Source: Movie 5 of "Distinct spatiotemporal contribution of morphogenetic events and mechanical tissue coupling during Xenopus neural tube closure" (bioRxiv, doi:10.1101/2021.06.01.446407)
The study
The authors film living Xenopus laevis embryos during neural tube closure, when the flat neural plate becomes a tube, and test how cell behaviours in the plate and the neighbouring surface ectoderm contribute.

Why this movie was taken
It compares a control embryo (left) with a Vangl2 morphant (right). Vangl2 is a planar cell polarity protein; a morpholino against it was injected into the dorsal blastomeres at the 4-cell stage to target the neural plate. The single magenta signal outlines cells. The caption does not name the marker; it is probably a membrane-targeted fluorescent protein. Its coverage is patchy, so dark areas may be unlabelled tissue. Confocal imaging, 10x objective, room temperature; each frame is probably a projection of a z-stack. Frames are 3 min apart, 42 in all (about 2 h if none were skipped). No clock, scale bar or labels are visible in the frames supplied, and the orientation of the embryos is not stated.

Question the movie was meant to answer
How do the shape of the neural plate and the movement of its cells over time compare between the control and the Vangl2 morphant embryo?

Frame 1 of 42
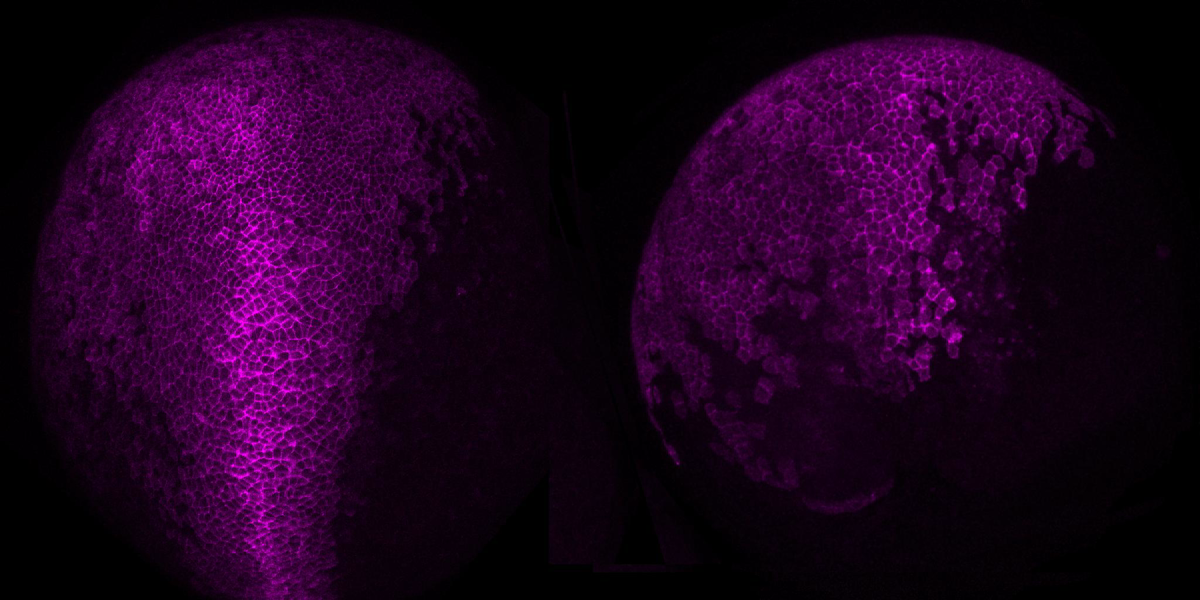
The neural plate here is the dorsal ectoderm that will narrow, lengthen, fold and close into the neural tube. In Xenopus it has a superficial epithelium, whose cell outlines we mostly see, over a deep layer. Closure normally combines convergent extension (cells intercalate toward the midline, lengthening the head-tail axis), apical constriction, which bends the sheet, and movement of the flanking surface ectoderm. Vangl2 helps give cells a shared planar axis, so they can orient junction shrinkage and intercalation. Dorsal injection at the 4-cell stage may also deplete it from the underlying mesoderm, so a defect need not originate in the plate alone. In other work, Vangl2 morpholino aimed more narrowly at the neural plate left somitic mesoderm convergent extension normal [PMC9868421].

The control plate is still open but already has an axis: a long, narrow band of strongly labelled cells follows the probable midline, widening toward the head. Midline cells have broad apices, on average about as wide as long though some are stretched across the axis, while their lateral neighbours look smaller. Marker inheritance may account for some of the brightness.

The morphant's labelled tissue is short and broad, with larger, rounder polygonal cells and no comparable narrow band, consistent with convergence having already failed. Tailward of it lies a rounded sheet with few labelled cells, ending in a thin bright rim beside a midline cleft. The sheet is about as dim as the control's unlabelled flank, so it is probably unlabelled tissue and not a hole; its rim may be the lip of a late-closing blastopore, or only the place where the surface turns out of view. One frame shows shape, not movement, and the two views may differ.

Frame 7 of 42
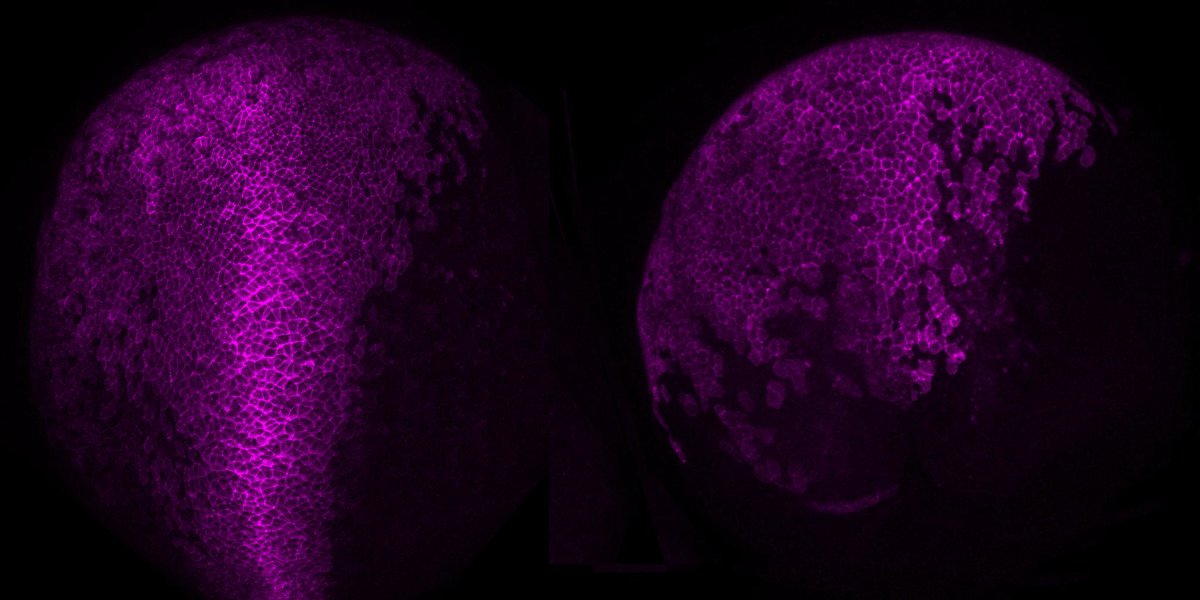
Over these 18 minutes the control plate already converges and extends. Its trunk half lengthens by about a tenth and narrows by about 7%, because cells nearer the head advance two to three cell lengths while those near the tail end hardly move or slip slightly tailward. A plate that was only drifting or rolling would not stretch like this. Lateral cells on both sides move inward, about one cell width each. Toward the head the plate mostly travels forward as a sheet. Surface area in the trunk half does not fall, and no deep groove or meeting of folds is visible, so this is still well before closure. I cannot follow individual neighbour exchanges, and deeper tissue or inward-moving surface ectoderm could also contribute.

The morphant's cells move too, but more weakly and in another pattern. Cells of the well-labelled flank shift about one cell width toward the midline, partly because the whole field rolls that way, and the tail end of the strongly labelled patch advances about one cell length tailward. The field narrows by only about 4%, somewhat more near the tail of the patch, and its head end shows no headward advance. Vangl2 loss therefore weakens convergent extension here without abolishing it.

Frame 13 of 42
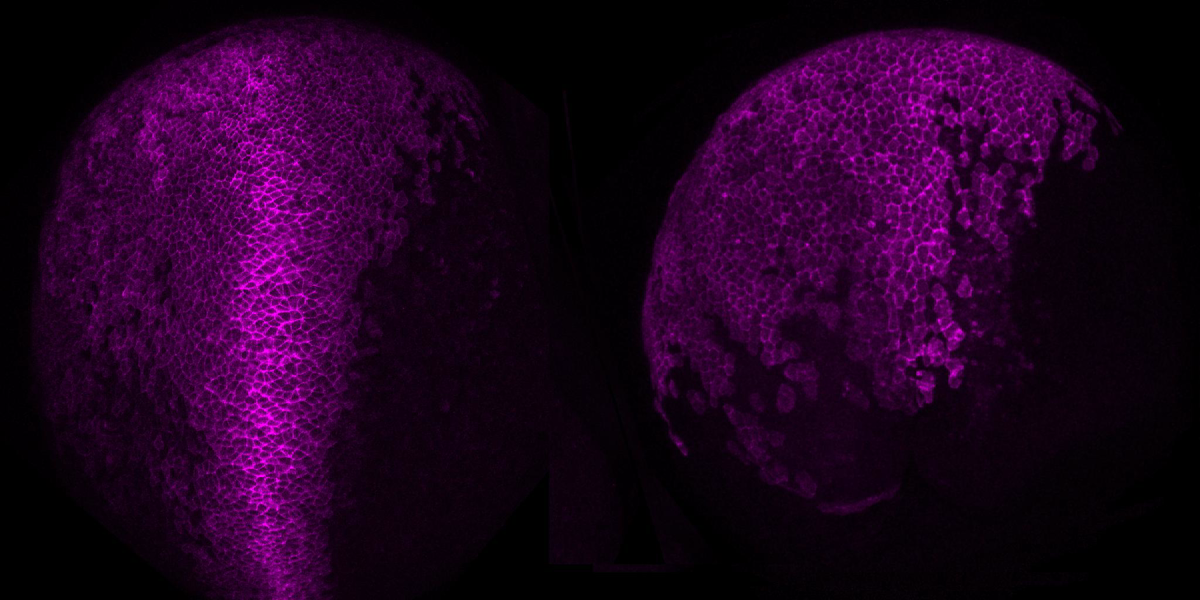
The control plate keeps converging and stretching along its axis. The trunk half narrows by another 8-9% and lengthens by about a tenth, bringing it to roughly 85% of its starting width and a quarter longer. Cells toward the head advance two to three cell lengths while those at the tail end stay almost in place, so the motion is elongation and not just rotation or a pull that carries the sheet along. Width lost is matched by length gained and cell apices keep their area, so narrowing proceeds without net midline apical constriction. Slow intercalation, probably under planar polarity control, is the likeliest conversion of narrowing into length, although pull from extending mesoderm may help. No distinct groove is visible.

The morphant's tissue again moves by about a cell length without making a narrow plate. Its well-labelled flank shifts one cell width or slightly more toward the midline, some of it shared with the rest of the field, and the tail end of the strongly labelled patch creeps another cell length tailward. The field narrows by about 3%, less than half the control's rate, and there is still no headward flow. The cleft and rim at the tail end persist. The longer interval strengthens the case for impaired, not absent, convergence, but cannot separate a plate defect from a mesodermal one.

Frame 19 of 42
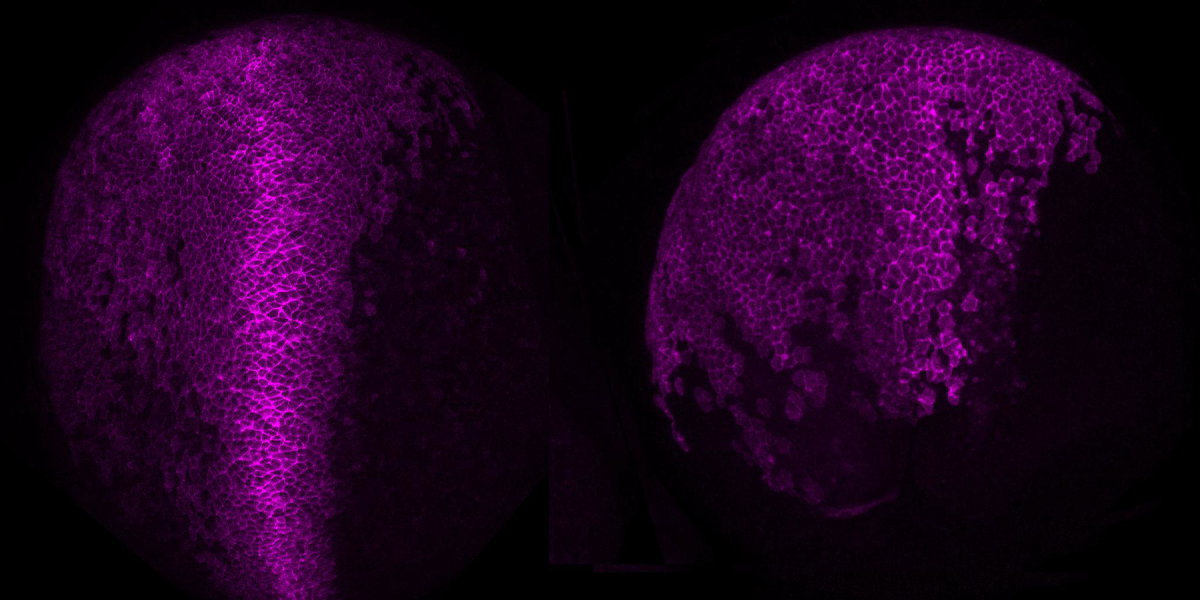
The control plate continues to converge and extend without a clear change in mechanism. Its trunk half is now about a quarter narrower and a third longer than at the start, with its area almost unchanged. Patches of lateral cells on one side and the edge of the labelled tissue on the other both shift toward the midline by one to two cell widths, while that edge also moves headward by about two cell lengths. The lateral ectoderm takes part, so it may be following the plate or helping to push it. If cells kept their neighbours, this much stretch would have drawn them out head to tail. They have instead become slightly wider across the axis than along it, so cells must be rearranging even though I cannot resolve single exchanges. In other work, Xenopus plate cells turn mediolateral while they intercalate, and fail to when planar polarity signalling is disrupted [PMC6115189]. No groove is visible.

The morphant's cells stay large and rounded. The tail end of the strongly labelled patch moves about another cell length tailward, while the well-labelled flank moves inward by close to one cell width, partly with the whole field. The field narrows by only about 3%, against 8-9% in a comparable control region. The Vangl2-depleted tissue is therefore mobile and still weakly convergent; the rim at its tail end persists.

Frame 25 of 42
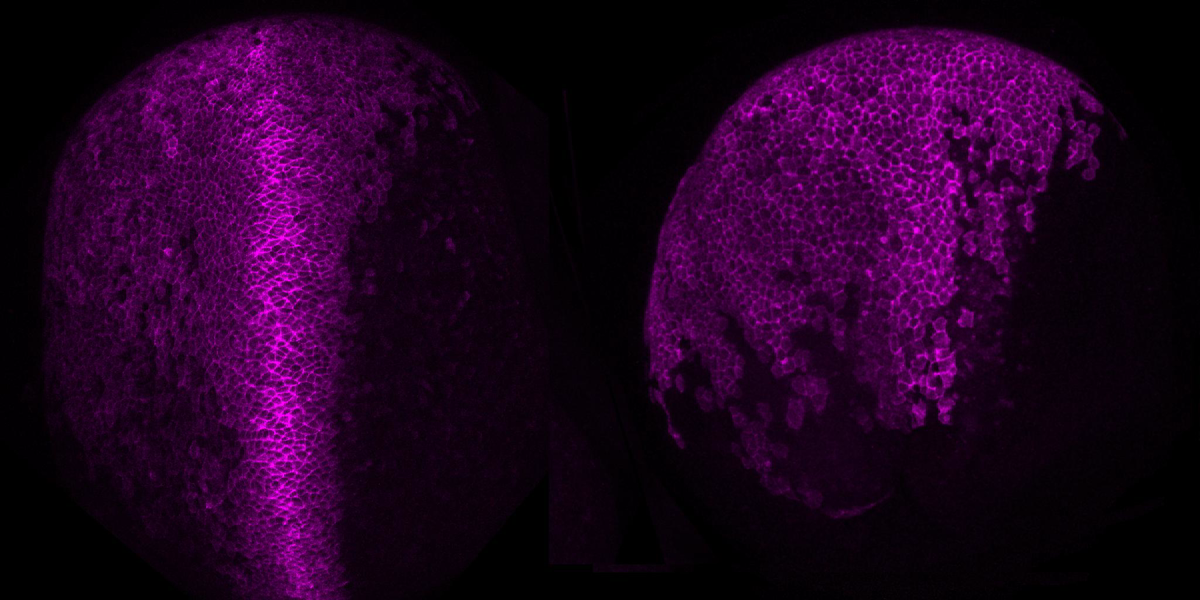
The control plate keeps narrowing by about a tenth per 18 minutes in its trunk half, but its flow is changing. The headward advance slows to one to two cell lengths, while tissue at the tail end now moves tailward by up to about a cell length, so the plate is lengthening toward both ends. Labelled lateral cells on one side approach by about two cell widths. The midline shifts the same way by about one, so part of that motion is embryo roll, but the gap between them shrinks and the band itself tightens. Length gain, about 8%, starts to fall behind loss of width. The lateral cells and the unlabelled gaps among them increasingly line up head to tail, which suggests that the flanking ectoderm is being drawn out along the axis, by stretch from the lengthening plate or by active rearrangement. Midline cells remain slightly wider across the axis, and no groove is clear.

In the morphant, the sideways roll has largely stopped, which makes the residual convergence easier to read. The well-labelled flank now barely moves, while cells on the far side of the bright patch shift toward it by up to one cell width and the tail end of the patch creeps about another cell length tailward. The field narrows by about 3%. This may be weak residual convergent extension, perhaps from incomplete Vangl2 depletion or deeper tissue. The rim at the tail end persists.

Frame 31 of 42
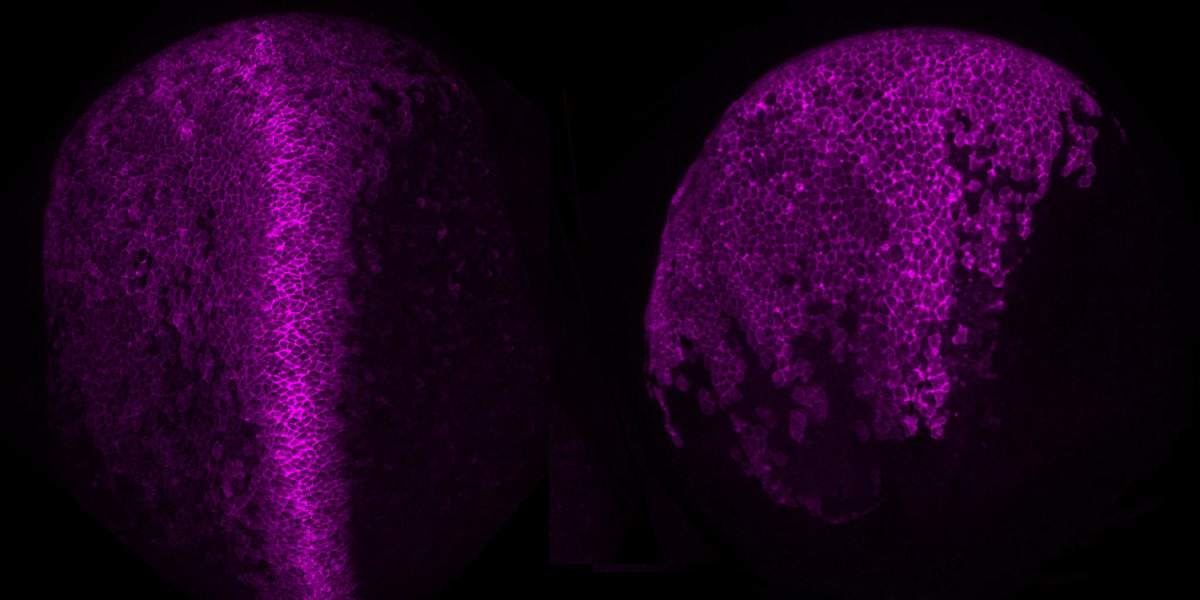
The control plate narrows at an unchanged pace, about a tenth in its trunk half over this interval, while it lengthens by about 7%. Labelled lateral cells on one side move a little over two cell widths inward, about twice as far as the midline, while the opposite border of the labelled band hardly moves. Embryo roll would carry all three together, so it explains only part of the shift. The flank and head-end cells advance one to two cell lengths headward, and the tail end of the flank moves tailward. Loss of width now exceeds gain in length, so the plate's visible surface begins to shrink. That could be the start of modest apical constriction on top of intercalation; a plate beginning to curve would also look foreshortened in projection. Midline cells stay slightly wider across the axis than along it. No clear groove or meeting folds are visible.

In the morphant, the tail end of the bright patch creeps about another cell length tailward. The well-labelled flank barely moves, but cells on the far side of the patch move in by up to about one cell width, so the field still narrows by about 3%. This slow axial drift with little narrowing fits impaired convergent extension. The rim grows fainter and sits slightly farther tailward, but closure there is not established.

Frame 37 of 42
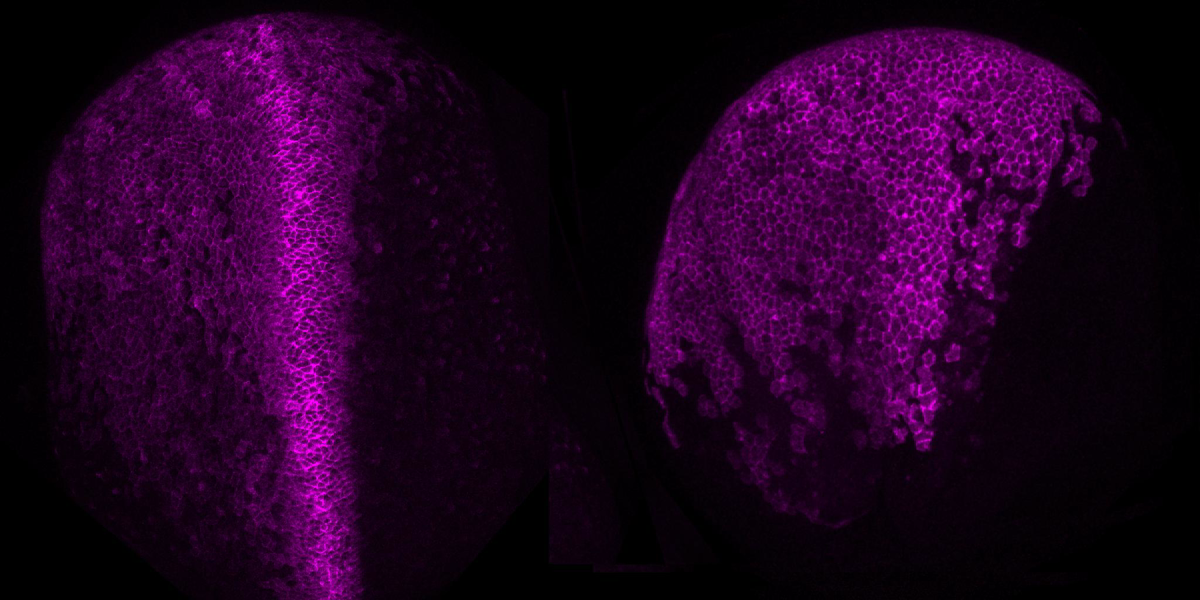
The control plate's convergence continues at the same rate, about 11% in the trunk half, while lengthening slows to about 6%. The narrowing is visibly one-sided: labelled lateral cells beside the band move more than two cell widths inward and up to two lengths headward, the midline moves about half to two-thirds as far, and the band's opposite border barely shifts. Whole-embryo roll would carry both borders together, so it cannot explain all of this. The band is narrowest toward the tail. Midline apices are now smaller than an hour earlier, by about a fifth, yet are still wider across the axis than along it. That fits continued intercalation with some apical shrinkage added, although curving of the plate would also make cells look smaller in projection. No meeting folds are visible.

The morphant's bright patch extends about another cell length tailward, and its tip becomes more ragged where unlabelled gaps separate labelled cells. The well-labelled flank stays almost still while the patch and the cells beyond it move toward it by up to one cell width or slightly more, narrowing the field by about 3%. Most cells stay large and rounded, so the Vangl2-depleted tissue can shift without shaping a narrow plate. The rim fades further; closure there remains unproven.

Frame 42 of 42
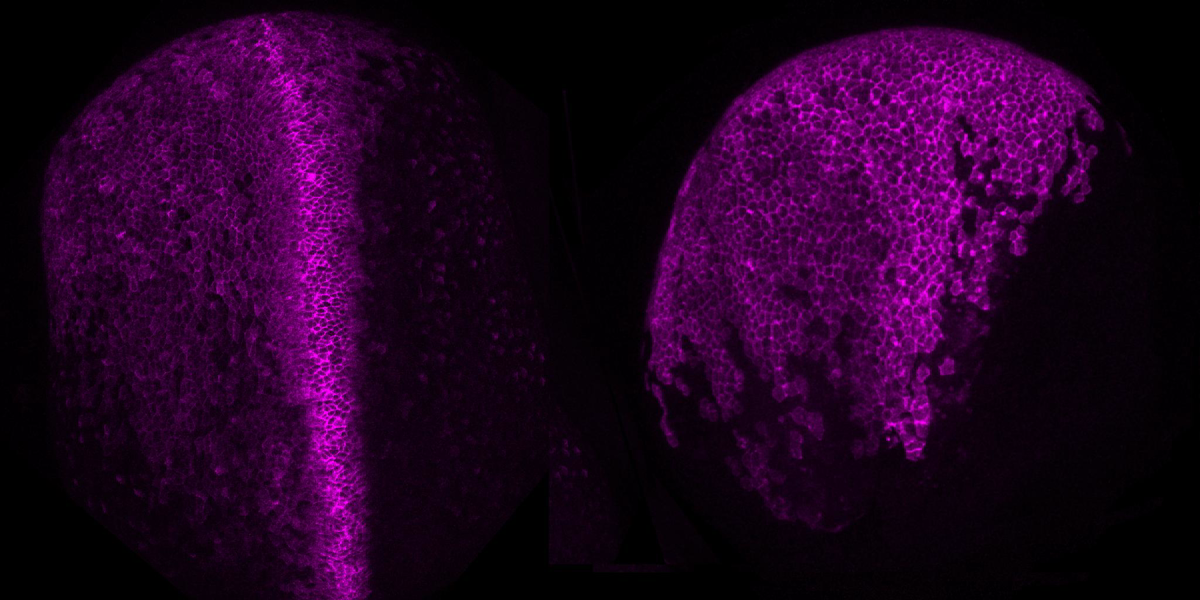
The control plate ends the movie still narrowing, by about a tenth in these last 15 minutes, while lengthening by only about 5%. Labelled lateral cells and the near edge of the band move the same way by two to three cell widths, and the far edge follows by less than one, so convergence is superimposed on growing whole-sheet shift or roll. Midline apices are smaller than before, a quarter or so below their starting area, though they remain slightly wider across the axis. They have not lengthened head to tail, so the lost width cannot come from cells merely slimming; it implies cell rearrangement, with late apical constriction or foreshortening accounting for the lost area. No folds visibly meet, so closure is not shown.

The morphant's bright tail-end patch creeps by about a cell length or slightly less, and its tip becomes slightly tighter, but the broad field keeps large, rounded cells and narrows by only about 2%. Over about two hours, the control's trunk midline falls to under half its width and gains about 70% in length, while the morphant's field loses about a quarter of its width and gains about a fifth in length. This supports a planar polarity requirement for full convergent extension, but cannot separate plate from mesodermal causes. The rim is faint but still present, leaving its closure unresolved.

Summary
The neural plate narrows and lengthens by convergent extension, in which cells rearranging toward the midline turn lost width into length; Vangl2 helps give them a shared axis. At 0 min (frame 1) the control plate already has a long midline band. Its trunk half then narrows steadily, by 7-11% every 18 min. It lengthens by about 10% per interval until about 54 min (frame 19) and more slowly after, because head-end tissue advances while tail-end tissue stays put and later moves tailward. By 123 min (frame 42) it is under half its starting width and about 1.7 times as long. Until about 72 min (frame 25) cell apices keep their area and become slightly wider across the axis, so cells must be exchanging neighbours, although single exchanges were not resolved. After that, apical area falls by a quarter or so, from apical constriction, foreshortening, or both. No folds visibly meet.

The morphant starts short and broad with larger, rounder cells. It still moves: one flank drifts about three cell widths inward by 54 min, partly with whole-field roll, and the tail end of its bright patch creeps about one cell length tailward every 18 min, roughly seven in all. Over two hours its field narrows by about a quarter and lengthens by about a fifth, with no headward advance. The rim at its tail end fades without demonstrable closure.

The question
The movie answers this partly. The shape difference is clear: frames 1 and 42 show the control plate as a long band that narrows further, while the morphant's tissue stays short and wide. The movement difference is one of rate and pattern, visible in frames 13, 25 and 42: control cells flow inward and apart along the axis, with a fast headward advance of the head end; morphant cells converge weakly, creep tailward and do not advance headward. Length relative to width rises nearly fourfold in the control's trunk midline, against about 1.6-fold in the morphant. This supports a Vangl2 requirement for full convergent extension. Patchy labelling obscures the true plate borders, the views may differ, and there is one embryo per condition. Vangl2 loss in mesoderm could contribute, although plate-targeted Vangl2 morpholino left somitic mesoderm extension normal in other work [PMC9868421]. Much of the morphant's defect predates filming. Neither embryo shows closure.

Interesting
1. Control midline cells start about as wide as long, become slightly wider across the axis while the tissue narrows, then lose area late. The order suggests intercalation first and apical constriction afterwards. The shape change is fairly certain; the late loss of area could be curvature of the plate. Segmenting and tracking cells in 3D, with a myosin reporter, would separate these.

2. Small labelled spots brighten and become more numerous in the control's unlabelled flank after about 75 min, several of them appearing in place. They might be deep-layer cells, such as future multiciliated cells, inserting into the surface ectoderm; tissue turning into view or mosaic label are alternatives. Confidence is low. Deep-layer lineage labelling and high-magnification z-stacks would test it.

3. The morphant's bright patch extends steadily tailward while its inward movement weakens with time. This could be residual convergent extension, or passive pull from mesoderm or late blastopore closure. The motion is fairly certain, its source is not. Graded morpholino doses, Vangl2 rescue, plate- or mesoderm-restricted depletion and laser cuts near the rim would help.

